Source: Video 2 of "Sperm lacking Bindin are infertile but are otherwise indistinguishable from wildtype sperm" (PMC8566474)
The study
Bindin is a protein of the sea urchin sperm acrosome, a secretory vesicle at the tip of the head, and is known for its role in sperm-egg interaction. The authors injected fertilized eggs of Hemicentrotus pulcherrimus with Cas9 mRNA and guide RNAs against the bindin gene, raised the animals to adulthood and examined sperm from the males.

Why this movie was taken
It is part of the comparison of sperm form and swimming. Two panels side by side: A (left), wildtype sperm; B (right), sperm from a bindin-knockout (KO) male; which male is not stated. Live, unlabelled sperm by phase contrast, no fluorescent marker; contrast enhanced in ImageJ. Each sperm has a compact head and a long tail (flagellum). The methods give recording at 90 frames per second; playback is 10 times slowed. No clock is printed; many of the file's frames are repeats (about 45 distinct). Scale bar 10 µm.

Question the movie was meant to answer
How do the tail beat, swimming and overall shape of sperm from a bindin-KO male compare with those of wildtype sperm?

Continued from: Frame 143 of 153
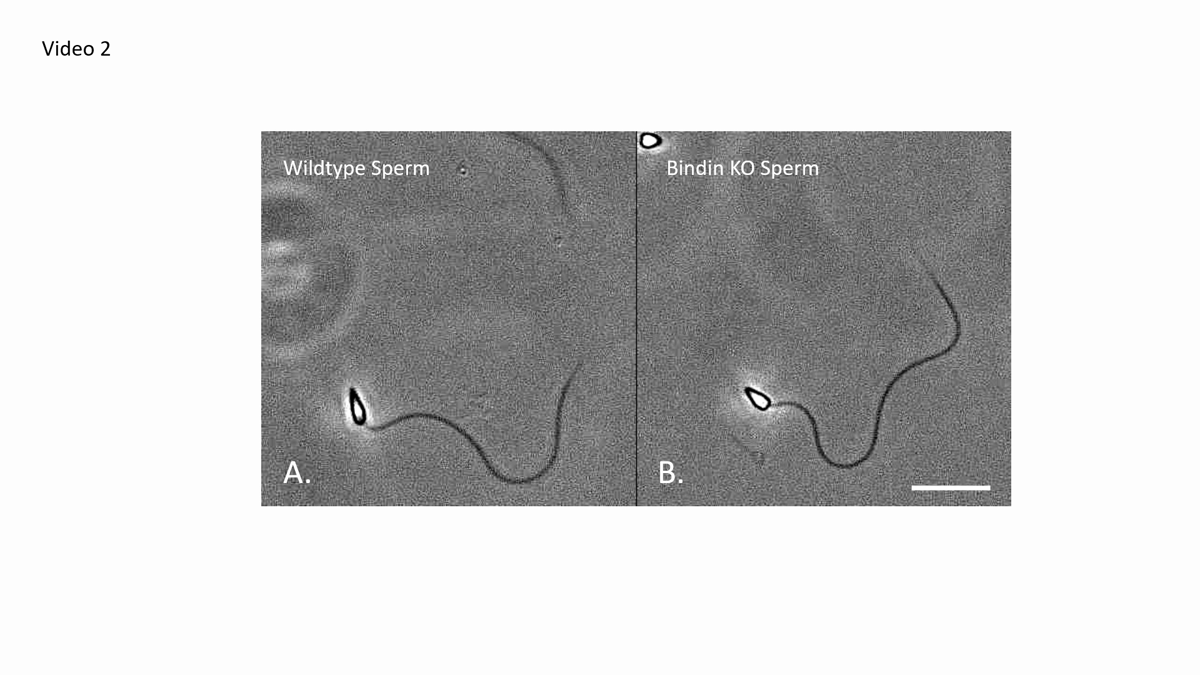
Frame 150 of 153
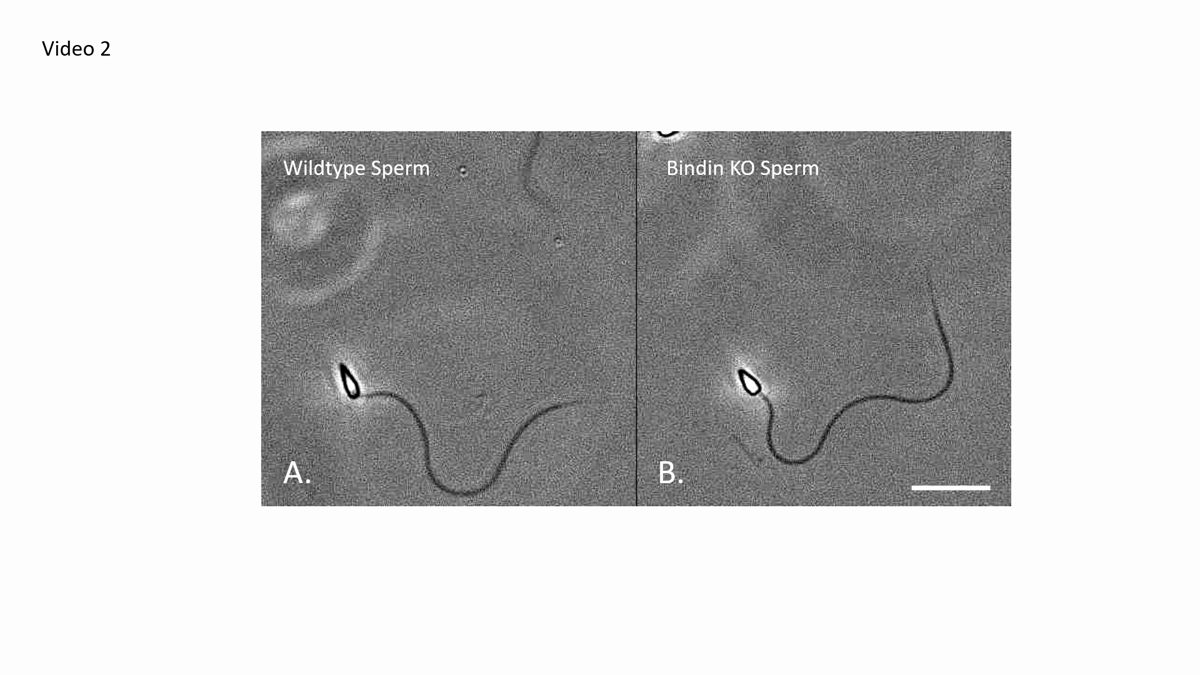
Both axonemes complete most of another beat. As basal sliding probably switches sides, each sends its new outer bend tailward, from about 8 to 21 µm along the wildtype flagellum and from about 1 to 10 µm along the KO one. Compared with where their predecessors began, the wildtype falls just short of a full cycle and the KO a little further short. If two images (about 22 ms) have passed, that is roughly 39 and 36 beats per second. The KO lag is now a little over a third of a cycle. Since the KO began about a quarter of a cycle ahead, it has lost about 0.6 of a beat in some 18–19, so this cell beats about 3% slower than its wildtype companion.

The KO head rocks clockwise by about 35° and mostly recovers, while the wildtype turns only about 10°, again showing that yaw depends on phase. The heads advance about 3.4 and 2.3 µm.

The other KO head is leaving the field without having been wholly in view. The tracked KO cell stays motile with propagating waves; its slower swimming and shorter head need more cells before Bindin loss can be blamed.

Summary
Each sperm swims by passing bends along its flagellum. In sea urchin sperm generally, dynein slides the axonemal microtubules; here both flagella form bends behind the head and send them tailward throughout about 0.5 s of real time (153 file frames, 45 distinct images at 90 per second). The wildtype beats at about 38.5 per second and the KO at about 37. The heads recoil as the base switches sides, which is probably dynein activity changing sides.

Unequal bending steers both cells clockwise. By frame 55 (about 0.18 s) they head down the arc, by frame 106 (about 0.35 s) they have swung round to return, and by frame 150 (about 0.5 s) each has covered roughly three-quarters of a circle. The wildtype circle has a radius near 15 µm and the KO circle near 12 µm, giving about 150 and 115 µm/s. The KO "lag" goes with a different waveform rather than failing waves: its bends lie about 24 µm apart and travel at 0.9 mm/s, against 29 µm and 1.1 mm/s in wildtype, and swimming and wave speeds are lower by about the same fraction.

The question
The KO sperm swims much like wildtype: it has one intact flagellum, tailward waves, a nearly matched beat and the same turning sense (frames 55, 76, 106 and 150). This pair differs in detail. The KO beat is about 3% slower, drifting from a quarter of a cycle ahead to a third behind; its waves are shorter, its outer bends tighter, and its path about a quarter slower and tighter.

In overall form, the KO head measures about 3.8 µm against 4.7 µm in wildtype, is slightly wider and lacks the long narrow tip (frames 1, 55 and 106), while its flagellum can be followed for about 48 µm against 42 µm. A scale error between panels would change head and tail the same way, so it cannot explain both.

The movie answers partly. Gross motility is clear for the tracked cells, but one well-followed cell per genotype cannot establish a Bindin effect, and acrosomes and fertilization are not shown.

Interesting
1. The KO head stays short through every orientation, whereas three wildtype heads have long tips; another KO head was always cut by the panel edge. Bindin may help fill or shape the acrosome, but a missing or discharged acrosome is not favoured: related work on bindin-KO sperm of this species found that they appeared normal and underwent the acrosome reaction (PMC8403831). In another sea urchin, males differ in sperm size, and shorter heads go with wider heads and longer axonemes (PMC2613923), the pattern seen here. I am fairly sure of the shape, tilt aside, and unsure of the cause. Blinded measurements from several males of each genotype and electron microscopy would test this.

2. The KO cell circles more tightly and slowly at a similar beat rate. Its flagellum has about 45% more average curvature toward one side, mostly from tighter outer bends. Calcium, depth near the glass, tail length or individual variation could set this. Confidence is high in the waveform difference between these two cells and low in a genotype effect. Tracking many cells at known height, with calcium imaging, would help.

3. A neighbouring wildtype sperm repeats its shape every three images (frames 96 to 136), so it beats near 30 per second, a larger gap from its companion than the KO shows. Energy supply or surface contact may vary between cells. Confidence is moderate, because there are only three images per beat. Recording at several hundred images per second would settle it.

